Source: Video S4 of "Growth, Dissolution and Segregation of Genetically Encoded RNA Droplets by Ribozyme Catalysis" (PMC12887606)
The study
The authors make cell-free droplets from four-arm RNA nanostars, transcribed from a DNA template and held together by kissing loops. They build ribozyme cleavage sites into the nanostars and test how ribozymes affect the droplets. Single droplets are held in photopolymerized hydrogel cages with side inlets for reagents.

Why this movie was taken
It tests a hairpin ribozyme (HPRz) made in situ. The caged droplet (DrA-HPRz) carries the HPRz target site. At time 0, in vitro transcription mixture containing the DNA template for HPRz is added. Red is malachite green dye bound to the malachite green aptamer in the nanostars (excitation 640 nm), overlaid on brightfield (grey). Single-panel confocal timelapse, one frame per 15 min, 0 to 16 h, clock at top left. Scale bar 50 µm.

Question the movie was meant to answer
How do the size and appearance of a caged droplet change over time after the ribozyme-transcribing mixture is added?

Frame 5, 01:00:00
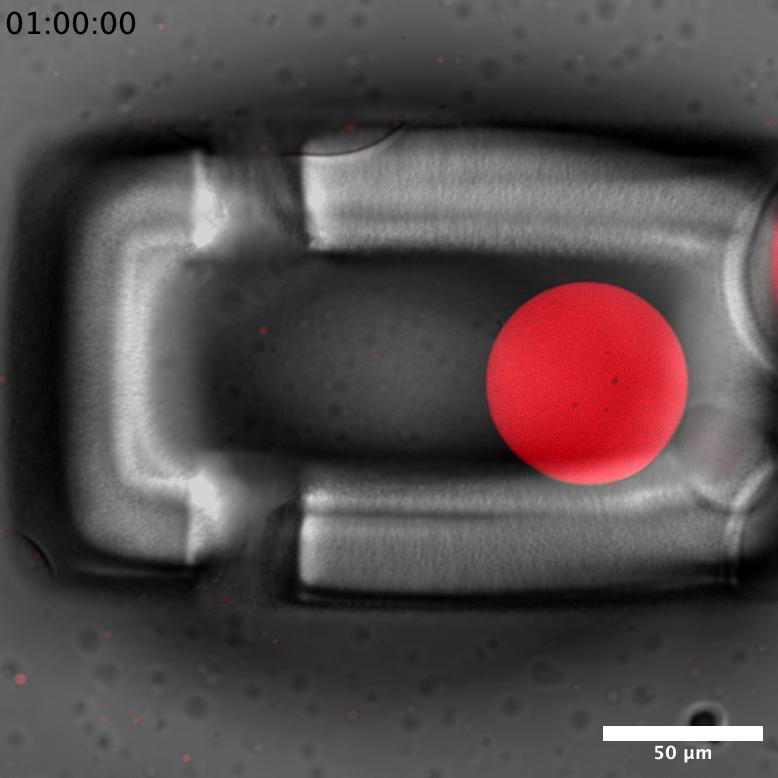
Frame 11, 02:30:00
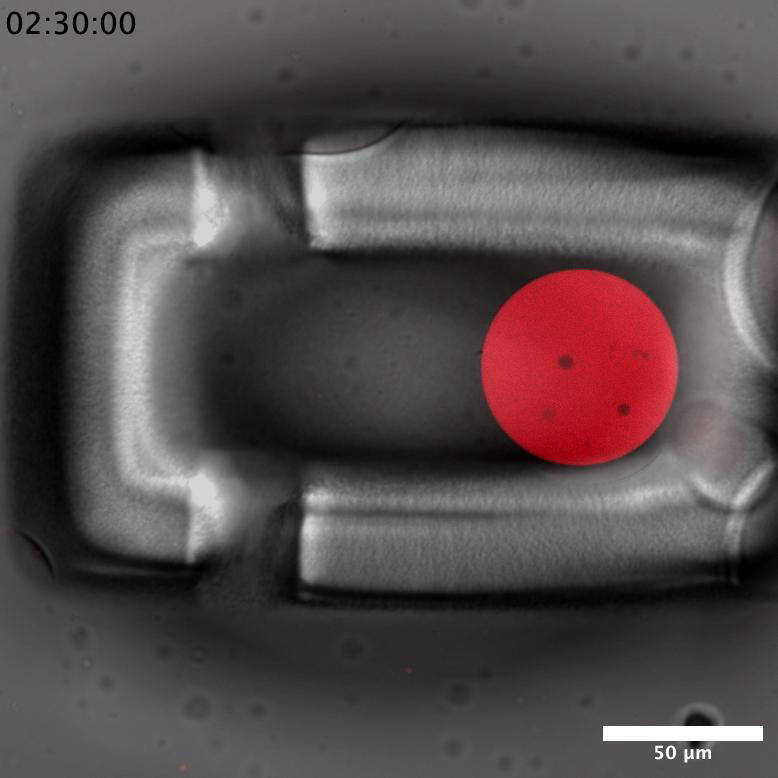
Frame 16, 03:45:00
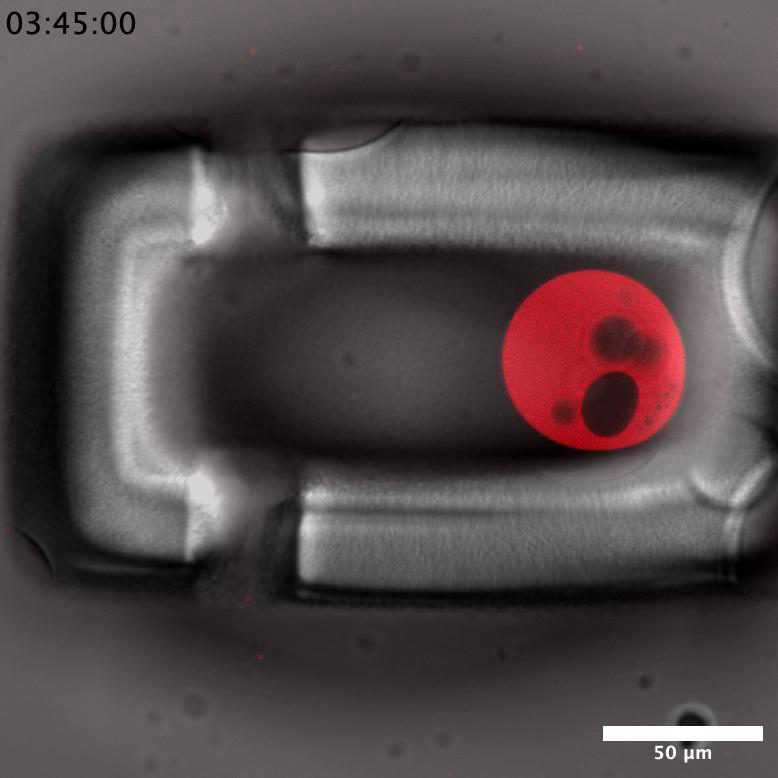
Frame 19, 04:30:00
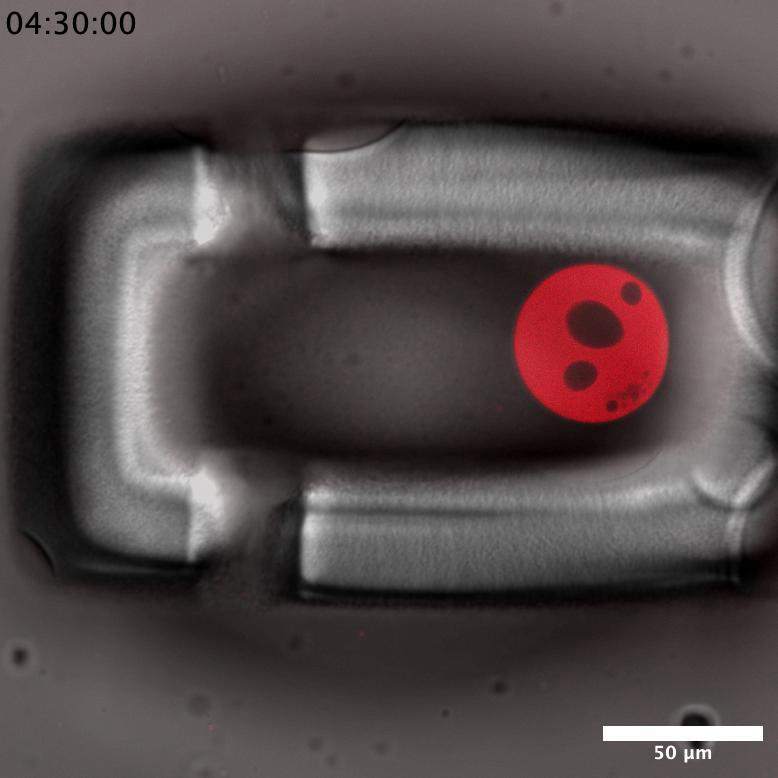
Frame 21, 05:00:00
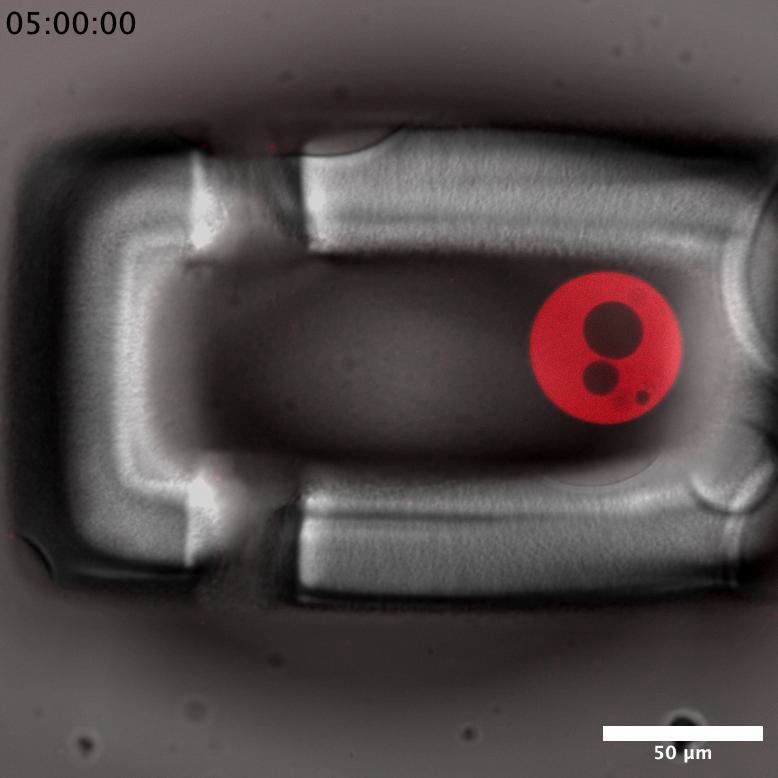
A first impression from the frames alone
Vacuoles open mainly on the side away from the inlets. At 03:00-04:00 almost all vacuoles lie in the middle and in the half facing the end wall, while the inlet-facing third stays nearly solid. If ribozyme entered through the inlets and cutting alone set where vacuoles open, I would expect the inlet side to fail first or no bias. The specks present at time 0 are also mostly on the same far side. Possible inferences: fragments escape quickly on the open side but build up on the confined side; the droplet keeps an uneven composition, such as template-rich or impure regions; or vacuoles grow from sites left by the old pockets. The notes do not discuss this bias.

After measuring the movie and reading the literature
Vacuoles lean one way, probably by chance
In one dissolving RNA droplet the internal holes sit mostly away from the cage openings for about two hours, but this lean is no bigger than a handful of randomly placed holes often gives, and it was absent when holes first opened in the one comparable droplet we could measure.

What could not be tested comes first: there is no z-stack, only one droplet in this movie, and one comparable movie. Any cause is untested.

When a ribozyme cuts the RNA nanostars of a droplet, watery vacuoles open inside it. The first reader saw them mainly on the side away from the cage inlets.

The lean is there in 1 of 1 droplet, but it is modest and brief. From 02:45 to 04:15 the area-weighted vacuole centre is 0.20-0.52 radii toward the end wall, and from 03:00 the inlet-facing zone holds at most 4% of vacuole area. "Open" is the wrong word: at onset (frame 11) they split 2/3 or 1/1, with the centre near +0.07, and faint vacuoles lie on the inlet side in frame 12. By frame 19 the offset is about 0.1 and later zero.

Is it more than chance? With random angles, p toward the wall is 0.02-0.03 at frame 12 and 0.05-0.20 after; with direction free it is 0.14-0.91. A third of the droplet as empty as this appears in some direction in 75-92% of random layouts. A positive control with all vacuoles folded to one side is detected with 8-9 vacuoles (p 0.016-0.040) but not with 4. A partial bias could be missed.

In Video S3, with the same cage layout, vacuoles open around the centre or slightly toward the inlets; only a later large one lies toward the wall. S5 is ambiguous because its inlets are unclear. In Fig. S8a vacuoles fill the section. One uncaged droplet also has vacuoles.

Old specks remain a weak rival. New vacuoles lie somewhat nearer the specks than random (0.31 vs 0.40 radii, p=0.09, 4 vacuoles), but none coincides and the specks fade by frame 9. Labelled ribozyme forms a rim round 4 of 4 droplets in Fig. S13, giving no visible reason for a strong inlet-side effect. With inactive ribozyme, 3 of 3 droplets keep their area (Fig. S11).

The paper reports transient vacuoles and plots their area, not their side in what I read. Off-centre vacuoles are ordinary in enzyme-cut DNA droplets (PMC10275875). I judge this lean most likely chance (about 70%, inference). A weak wall effect on how long vacuoles last is not excluded.

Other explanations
1) Fragments escape on the open side and are held near the wall, about 8%. FOR: direction of offset; late S3 vacuole. AGAINST: S3 opens centrally; the one uncaged droplet seen in the field (05:15-05:30) also has vacuoles, so caging is not required for them (this does not test side). Fragment concentration is not measured.
2) Sectioning or position effect, about 10%: vacuoles are partly out of plane, may float or settle, and merge. FOR: blurring; at frames 18-19 the big vacuole is lost and the radius falls 87.5 to 79.4 px. Untested: z.
3) Growth from old specks, about 7%. Measured against the same-radius random-angle null, frame-11 vacuoles lie somewhat nearer the frame-1 specks than expected (mean 0.31 vs median 0.40 radii, p=0.09, n=4 vacuoles and 3 specks): a weak hint for it. AGAINST: every vacuole is still 0.26-0.36 radii from the nearest speck, and specks have faded by frame 9. Specks move, and 15-min sampling prevents tracking.
4) Uneven composition (template-rich or impure zones), about 5%. Template encapsulation is reported by the authors, its position is not shown. No visible structure in frame 9.
5) Ribozyme entering faster on the inlet side: not supported. Labelled ribozyme forms a rim around the droplet in the examples of Fig. 3f and in 4 of 4 droplets in Fig. S13 by eye; the paper plots radial profiles, which average over direction, so a weak side bias is untested.

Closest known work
Nearest: PMC10275875 (opened). Restriction enzyme in DNA nanostar droplets makes vacuoles that grow and pop, attributed to osmotic pressure of trapped fragments; vacuoles are in many instances visibly toward one side. Same: cleavage-driven, off-centre vacuoles. Differs: DNA, protein enzyme, no cage or inlet. Left as new: only a side preference relative to inlets, which is not established here.
PMC13680278 (opened in part): RNA droplets with mutated template form long-lived vacuoles after low-density regions appear. Differs: no cleavage.
PMC12887606 (source, opened): vacuoles reported and area quantified, not position.
PMC11082165 (search result only): droplets swim in chemical gradients; a lead, not a test.

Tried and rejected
The quadratic background fit failed once vacuoles were large (slopes to −0.75 after frame 13) and gave rim hits in S3; those values were discarded, including small p values in S3 frames 1, 4, 5 and 15 that came from such hits, and replaced by a bright-pixel plane fit. Its vacuole lists were kept only for main frames 1, 11 and 12. A left-right intensity slope as proxy for ribozyme entry (−0.02 early, +0.04-0.05 at frames 10-11) was rejected: the wall is overlaid behind the droplet and the slope is a few percent. In S5 hits near 0.8-0.9 in frames 40-43 are likely false, so area-weighted values are used. Searches on asymmetric vacuole placement gave no closer paper.

